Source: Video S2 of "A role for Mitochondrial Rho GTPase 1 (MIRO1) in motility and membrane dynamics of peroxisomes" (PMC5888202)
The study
MIRO1 is a GTPase known from the mitochondrial outer membrane, where it takes part in linking mitochondria to the microtubule motors kinesin and dynein. The authors express versions of MIRO1 in cultured mammalian cells, track peroxisomes by live imaging, and ask whether MIRO1 has any role at peroxisomes.

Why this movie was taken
It is the MIRO1-expressing member of a pair; Video S1 is the control with the marker alone. A living COS-7 cell was co-transfected with EGFP-SKL (green, marks peroxisomes) and Myc-MIRO1V13-Pex, a constitutively active GTPase mutant whose membrane anchor was swapped so that it goes only to peroxisomes. The MIRO1 protein itself is not visible. Single panel, spinning-disk microscope, 60x objective, 37°C. Stacks of 5 planes (0.5 µm, 100 ms exposure per plane) were streamed continuously; how planes were combined for display is not stated. The movie has 250 frames and is played at 10x real speed; no clock is printed and the exact frame interval is not given. Scale bar 20 µm.

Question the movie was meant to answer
How are peroxisomes distributed and how do they move in a cell expressing this MIRO1 construct?

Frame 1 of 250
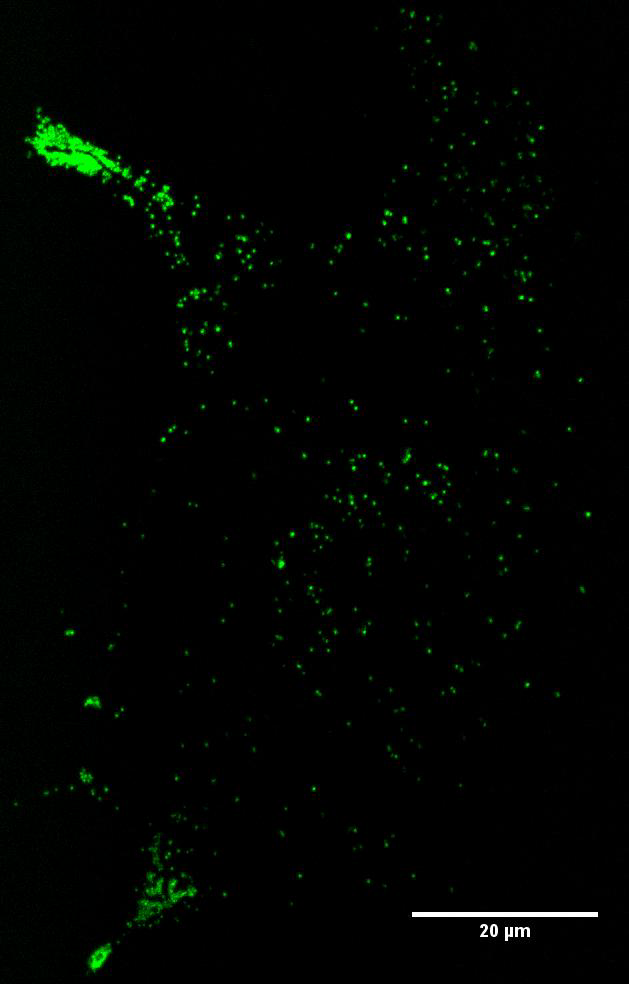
Peroxisomes are small single-membrane organelles that handle fatty-acid oxidation and hydrogen peroxide. EGFP-SKL reports them because the SKL tail is recognised by the import receptor PEX5 and carried into their matrix, so each bright spot is a peroxisome, or several too close to resolve. In mammalian cells, most peroxisomes normally jiggle in place, spread through the cytoplasm, while a minority make fast runs along microtubules, driven by kinesin toward the plus ends, mostly at the cell edge, and by dynein back toward the centre. On mitochondria, MIRO1 helps link the organelle to these motors. Here an active-state mutant is placed only on peroxisomes, testing whether it can change where they sit and how they travel.

The population is already strongly uneven. Peroxisomes are packed into the end of one extension until individual organelles merge, and they thin out along its stalk toward the cell body. A smaller crowd fills another extension at the opposite end, while the interior holds sparse, mostly separate puncta. This fits net plus-end transport during the expression period before filming, probably through kinesin, though retention at the tips could contribute. A single frame shows neither direction nor speed, and some scattered puncta might belong to a neighbouring cell.

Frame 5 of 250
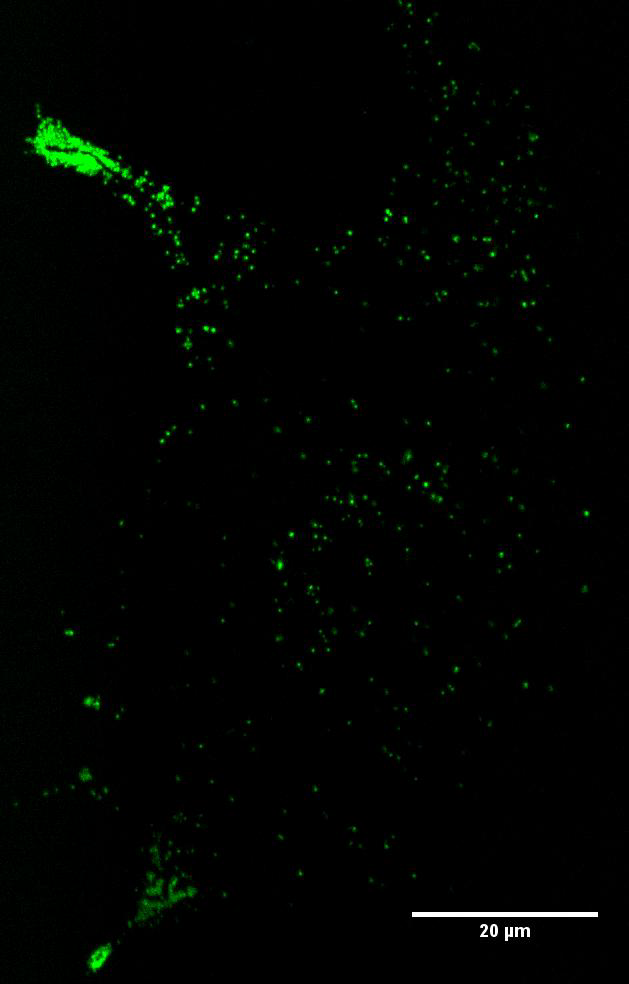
Most peroxisomes hold their places over this short interval, about 2 s if each stack takes roughly 0.5 s, while one makes a rapid directed run. Just inside the base of the crowded extension, a peroxisome leaves a streak about 2 µm long and then reappears as a compact spot farther into the cell, away from the packed tip. That is a few micrometres per second at most, too fast and straight for jiggling, and it fits motor transport along a microtubule. Its inward direction would suit dynein, but the filament's polarity is unseen, and the spot's identity between frames is likely rather than certain.

The packed tip keeps its outline, with only small shifts in the central gap and at its margin. So the accumulation looks like a retained store rather than one visibly filling now, and inward runs may still occur despite the active MIRO1. The weaker puncta elsewhere suggest bleaching or focus change, not peroxisome loss.

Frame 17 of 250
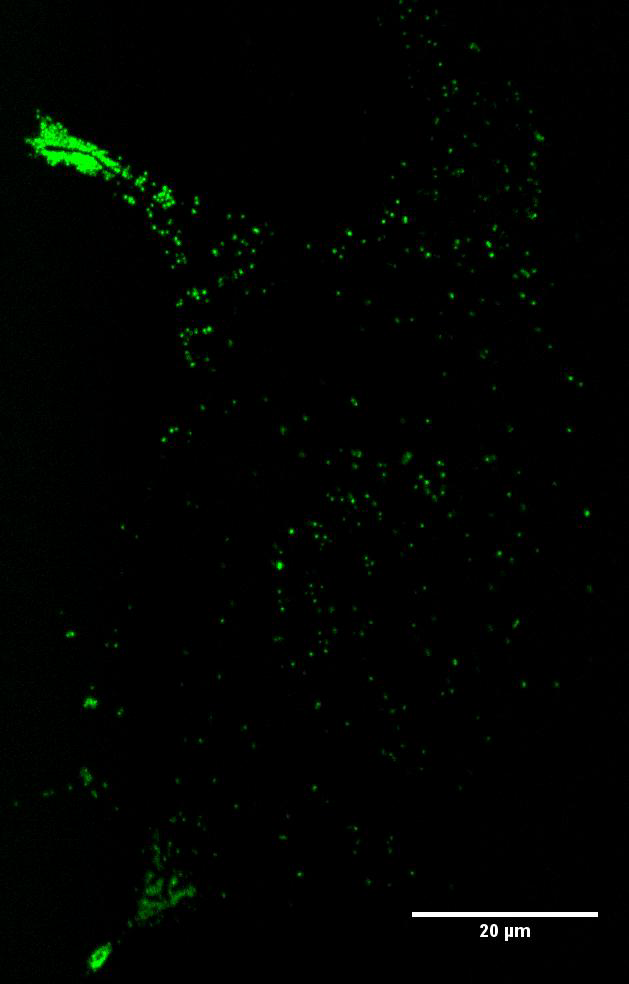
Most peroxisomes still jiggle around fixed positions over about 6 s, on the same assumed 0.5 s per stack, but a few run. In the lobe across the gap from the crowded extension, two separate peroxisomes each travel about 2.5 µm in roughly 3 s, at 0.9 to 1 µm/s, toward the nearby cell edge. That fits motor transport, perhaps by kinesin, though microtubule polarity is unseen. Near the base of the crowded extension several puncta come to lie in a loose diagonal file, and another group keeps its neighbours as it rearranges into a bent row. Such files suggest shared microtubule tracks, though chance alignment is possible. Active MIRO1 on the membrane thus does not keep every peroxisome in continuous motion.

The packed tip neither grows nor disperses, which supports a retained store. Its margins do remodel: the outermost puncta in a thin projection now sit roughly half a micrometre closer to the pack, and a notch deepens along one side. Motor pulling or movement of the cell edge could each explain this.

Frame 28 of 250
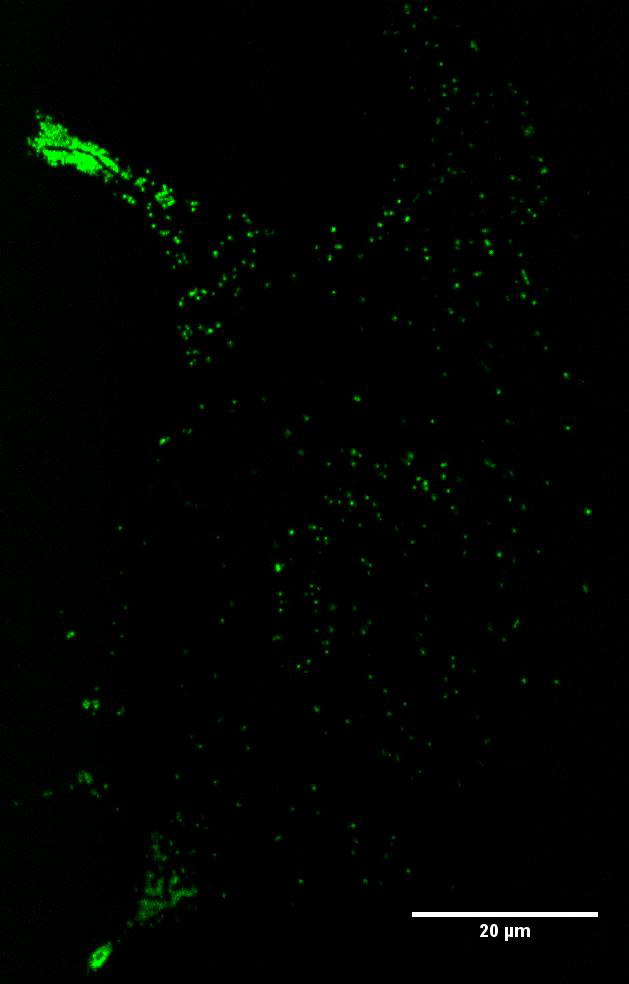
Peroxisomes are mostly making short, slow local movements among neighbours, over about 5 s on the same assumed timing, with a few faster trips. In the cell body on the far side, one moves steadily about 2 µm in 2 s, the pace of a brief motor run. Below the crowded extension, two or three separate puncta draw together into a short rod and then a compact spot, which lengthens again by the current frame. They may be meeting on a shared track or sticking together. Fusion is unlikely, since mature mammalian peroxisomes are not known to fuse readily, and the spot re-elongates.

At the base of the extension, the diagonal file tightens into a nearly continuous row and then loosens. This strengthens the case for a common microtubule, though the filament remains unseen. Across the gap, a bright peroxisome creeps about 1.5 µm toward that base, roughly 0.3 µm/s, which could reflect intermittent motor pulling, or drag by a moving filament or neighbour.

The packed tip remains a retained store: small gaps and edges shift, but I see no clear arrival or departure.

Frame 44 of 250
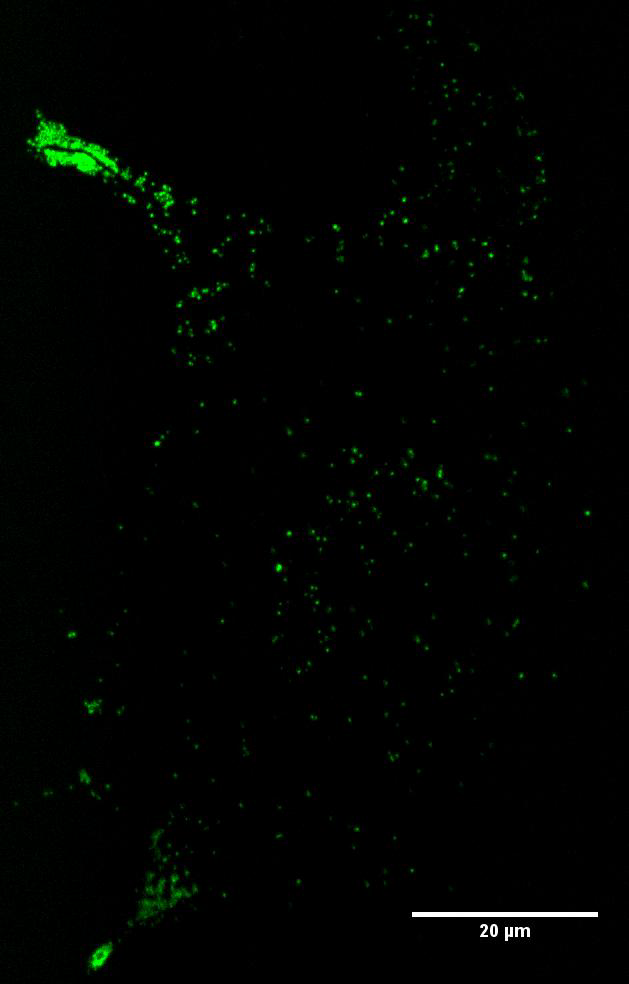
A bright peroxisome in the lobe across the gap makes a clear directed run. It leaves a small cluster and covers about 5 µm in roughly 4 s on the assumed timing, heading toward the cell margin, and then halts beside other peroxisomes. At about 1.2 µm/s, along a nearly straight path, this is motor transport on a microtubule by any ordinary reading; its direction would suit kinesin if plus ends point to the edge, but polarity is unseen.

Elsewhere peroxisomes rearrange into short lines with little net travel. Near the base of the crowded extension, a clump spreads into a slanting row; across the gap, a loose group settles into a file about 3 µm long. Several such files make shared tracks more likely than chance alignment. A faint streak beside the slanting row, roughly 2 µm long and visible only once, may be another brief run.

The packed tip still shows no clear net gain or loss. Its central gap becomes more continuous and a notch in its lower margin fills, so peroxisomes there can shift locally while remaining retained.

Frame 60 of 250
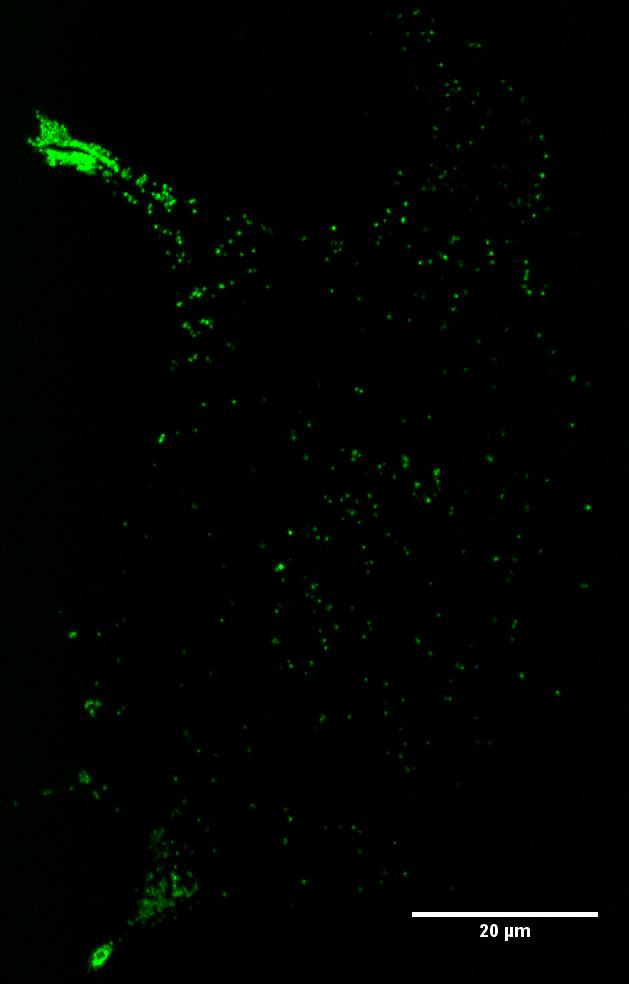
Several peroxisomes run a few micrometres in this interval of about 8 s on the assumed timing, while most only shift locally. In the lobe across the gap, one travels about 2.9 µm in 2.5 s, close to 1.2 µm/s, toward the cell edge; another, near that lobe's margin, jumps about 2 µm outward within 1.5 s. These bursts fit brief motor engagement on microtubules.

The files described earlier prove temporary. The 3 µm file across the gap loosens into a scattered group, and near the extension's base one upright file breaks up while a neighbouring clump re-forms as a short row. Farther down that side of the cell, an elongated bright punctum, perhaps two touching peroxisomes, tilts and creeps about 0.7 µm toward the extension.

The packed tip remains a retained store, and the peroxisomes along its stalk largely keep their places. Inside the pack, the central gap narrows toward the stalk, partly undoing its earlier opening, and the outer margin draws in slightly between two projections. Peroxisomes are probably shuffling there without net export, though movement of the cell edge could contribute.

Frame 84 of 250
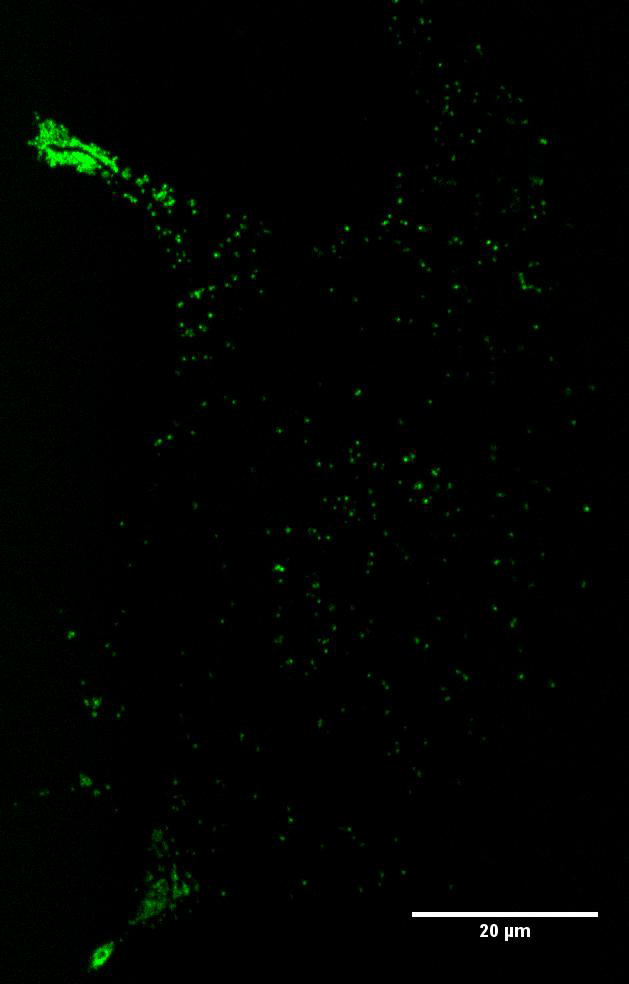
A bright peroxisome in the lobe across the gap makes the fastest run so far. Over about 1.5 s on the assumed timing it covers roughly 4.7 µm toward the cell margin, near 3 µm/s on average, and is drawn out into streaks because it moves while each stack is being taken. It then slips back about 1 µm and stops. So fast and direct a move, with a recoil at its end, fits motor transport on a microtubule followed by release or a pull from an opposing motor.

Most other peroxisomes keep shuffling locally, over about 12 s, and contacts between them prove reversible. The elongated punctum far below the crowded extension resolves into two spots about 1 µm apart, which supports my reading of two touching peroxisomes, although the last step of a fission cannot be excluded. Near the extension's base, the short row turns upright and spreads out.

The packed tip remains a retained store. Its outer lobe becomes rounder and the central gap reopens toward the stalk, so the pack stays deformable, whether motors, cytoskeletal movement or the cell edge drive the changes.

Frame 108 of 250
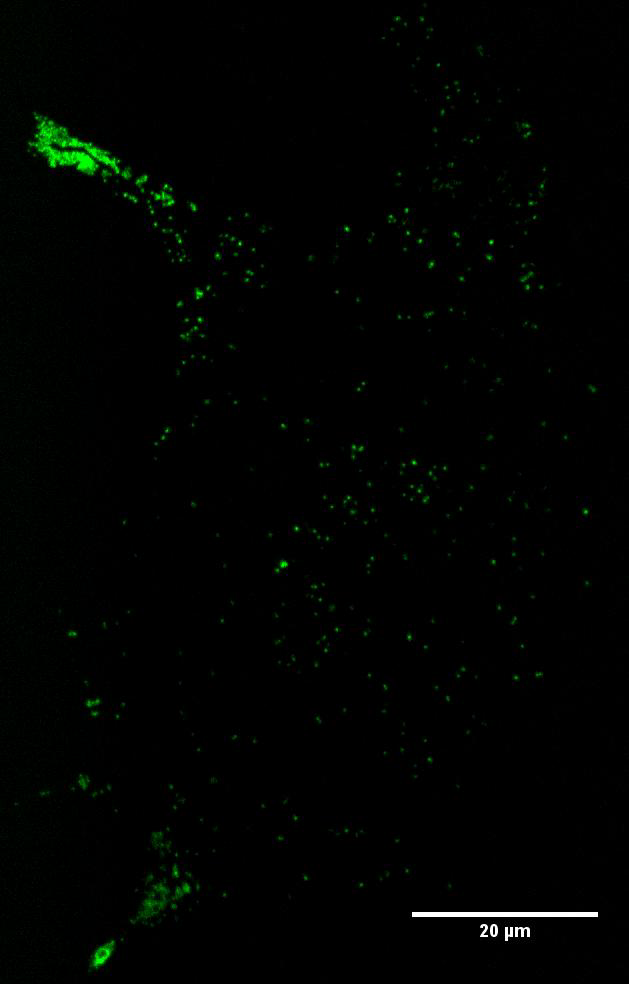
Peroxisomes in the cell body mostly shuffle locally over about 12 s on the assumed timing, but at least two travel farther. In the interior, one moves about 2.8 µm in 4 to 5 s and joins a small cluster. Along the cell margin below the crowded extension, a faint one moves about 2.5 µm in a similar time toward that extension. At roughly 0.6 µm/s both are steady and directed, slower than the fast bursts, which suits a motor working against drag or pausing often.

Contacts also form and break. One elongated punctum in the sparse interior stays single for most of the interval, then resolves into two spots roughly 0.8 µm apart; a touching pair is the simplest reading, though the final step of fission remains possible. Several peroxisomes on the side away from the crowded extension come to lie in a loose line, while a short row near the extension's base scatters.

The packed tip remains a retained store while its outer lobe flares again and the central gap shortens toward the stalk. This reversible reshaping suggests retention without rigid anchoring.

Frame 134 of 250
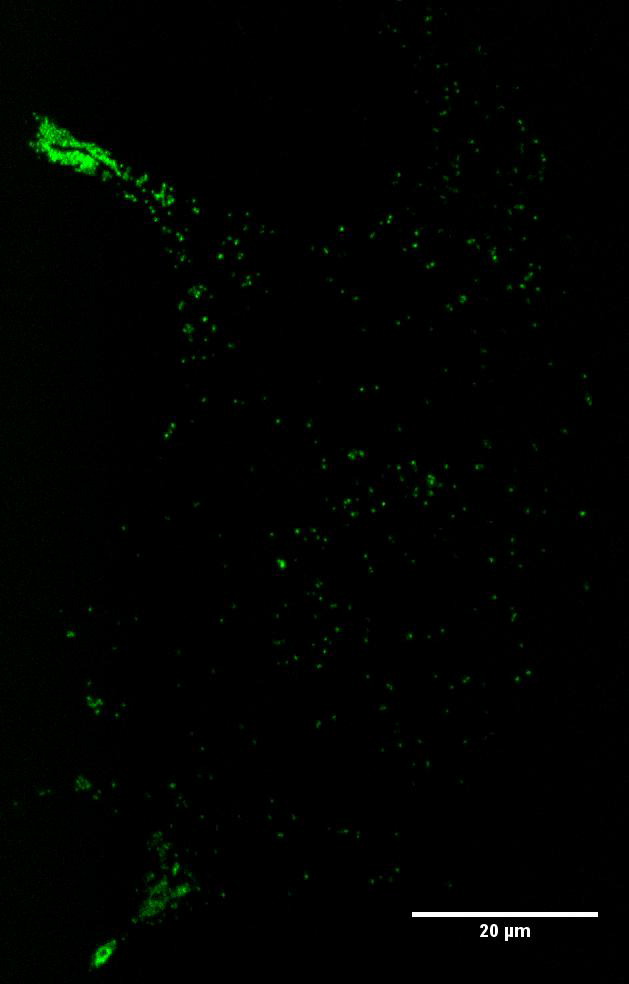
Two peroxisomes travel well beyond local jiggling over this interval of about 13 s on the assumed timing. A faint one beyond the gap covers about 4.3 µm in 3.5 s, near 1.2 µm/s, from the cell margin into the far lobe; it dims between stacks, so its identity is likely rather than certain. Deeper in the cell, another creeps about 3.5 µm in 8 s, passing close to a stationary peroxisome without joining it. The first fits a motor run, the second slower or intermittent pulling.

In the sparse interior, two nearly touching peroxisomes about 0.6 µm apart separate stepwise to roughly 1.5 µm and stay apart. Motors could be pulling one or both along a track, although a recently completed fission would look similar.

The packed tip remains a retained store with no clear net export. Its outer lobe narrows and a projection on its lower margin draws in by roughly 0.7 µm, yet two outermost puncta stay nearly in place, now separated from the pack. Simple retraction of the whole cell edge would probably have carried them along, so local shifting of peroxisomes inside the tip seems likelier here.

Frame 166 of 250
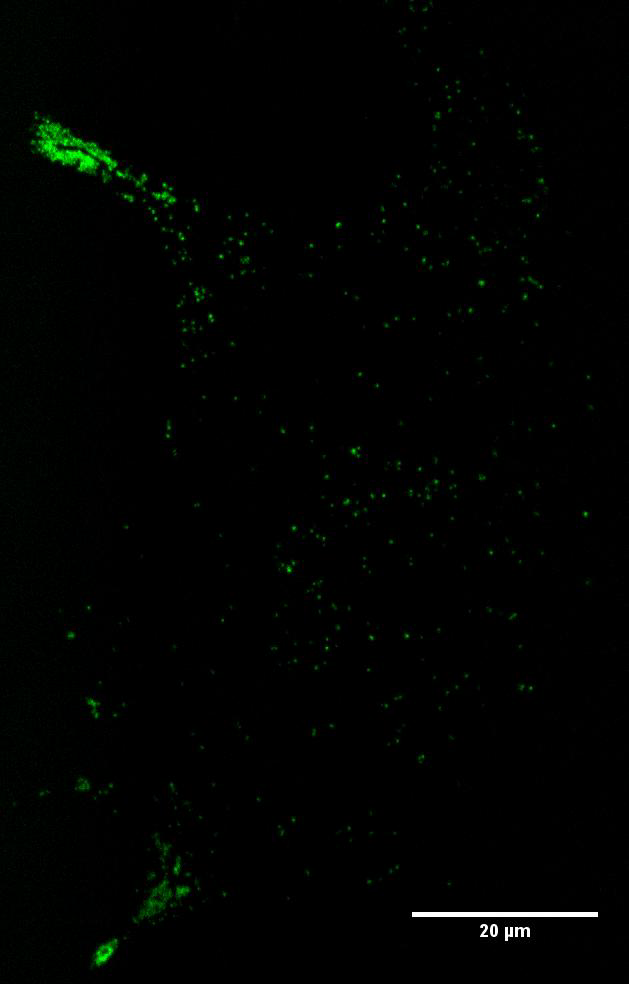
A bright peroxisome makes the longest run followed so far, this time inward. It leaves the margin between the crowded extension and the far lobe and travels about 7.5 µm into the cell in some 6.5 s on the assumed timing, about 1.1 µm/s with a pause of a second partway, and halts among stationary peroxisomes. Run, pause and run again fits a motor on a microtubule, and the inward direction suits dynein. A fainter one moves about 4.5 µm along the cell margin, away from the packed tip, and passes two bright peroxisomes without stopping. MIRO1 on mitochondria serves both kinesin and dynein, so inward runs do not argue against it.

Slower motion continues. In the separated interior pair, one member creeps about 1.6 µm away at about 0.1 µm/s, widening the gap to roughly 2.3 µm, so weak or intermittent pulling, or drag, is likelier there.

The packed tip remains a retained store, with no clear net export. The outer end of its central gap fills in by nearly 1 µm and a small clump becomes distinct at the stalk. Local rearrangement, with some focus change, could explain both.

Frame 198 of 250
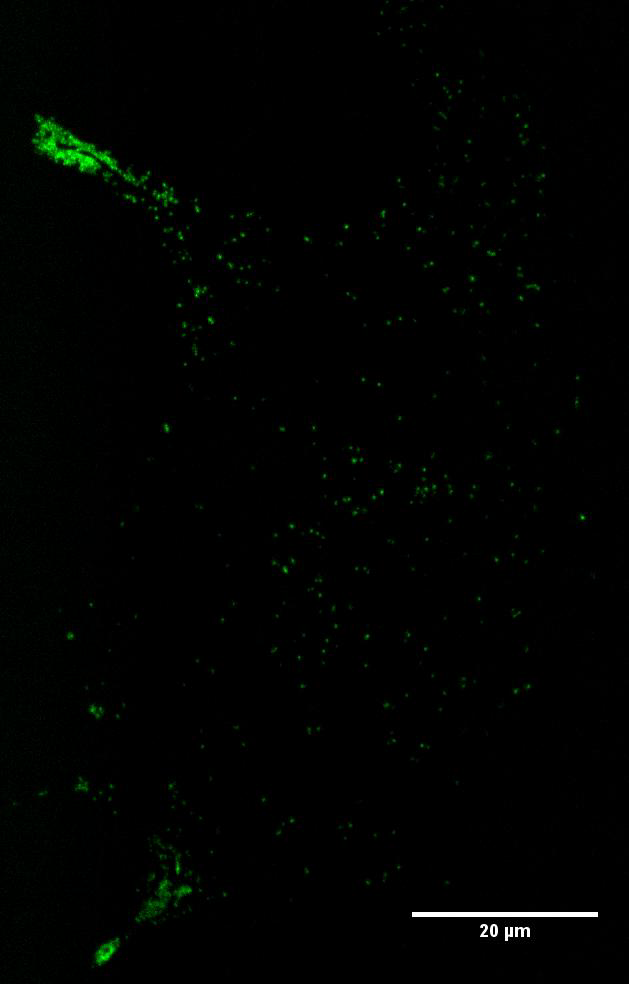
Peroxisomes in the cell body still move mostly locally, with one clear short run: deep in the cell, one that lies beside a small group leaves it and covers about 2.5 µm in 3 s on the assumed timing, some 0.8 µm/s, a motor-like pace.

A pair far below the crowded extension, probably the two that parted earlier, begins a little over 1 µm apart, draws into one compact spot, parts again, and closes up once more by the current frame, over roughly 16 s. Such repeated meeting and separating favours reversible contact over the fission I could not exclude, though a third faint peroxisome wanders past and their identity is likely rather than certain. Across the gap from the extension's base, a loose cluster spreads and several members settle into a short row about 3 µm long, fitting brief alignment on a shared, unseen track.

The packed tip remains a retained store. A small clearing, about 0.7 µm wide, opens in its outer lobe, peroxisomes bridge the central gap, and those at the stalk form a more continuous row, so organelles probably still shuffle inside without visible net export.

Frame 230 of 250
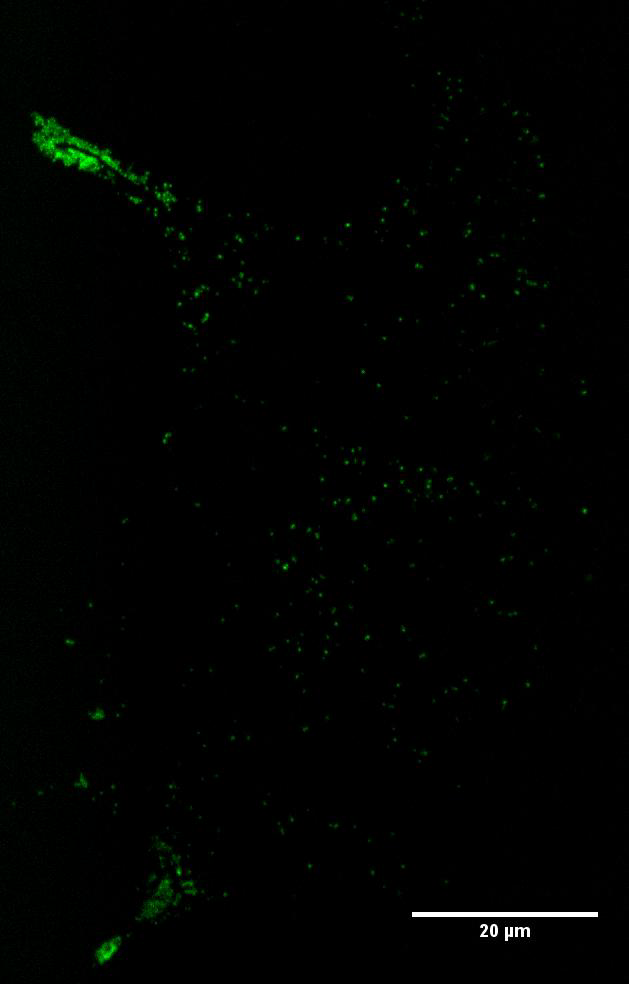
Peroxisomes in the cell body again make brief directed runs within an otherwise quiet population, over about 16 s on the assumed timing. In the interior, a bright one sits almost still, then moves about 2.4 µm inward in 3 s and afterwards slides back about 1 µm. Deep in the cell body another covers about 2.7 µm in 3 s, near 0.9 µm/s. Run, stop and recoil fit motor engagement and release on a microtubule, or a pull between opposing motors.

Across the gap from the crowded extension, an isolated peroxisome steps about 1.2 µm toward it within roughly 3 s, then stays almost in place. The pair far below the extension creeps the other way, about 1 µm farther from the packed tip, while stretching and compacting but never parting widely. Active MIRO1 thus leaves movement in several directions.

The packed tip remains a retained store. The clearing in its outer lobe closes, a notch opens at the outer margin, and the bridged central gap becomes continuous again. Peroxisomes therefore probably keep shuffling inside without visible net export.

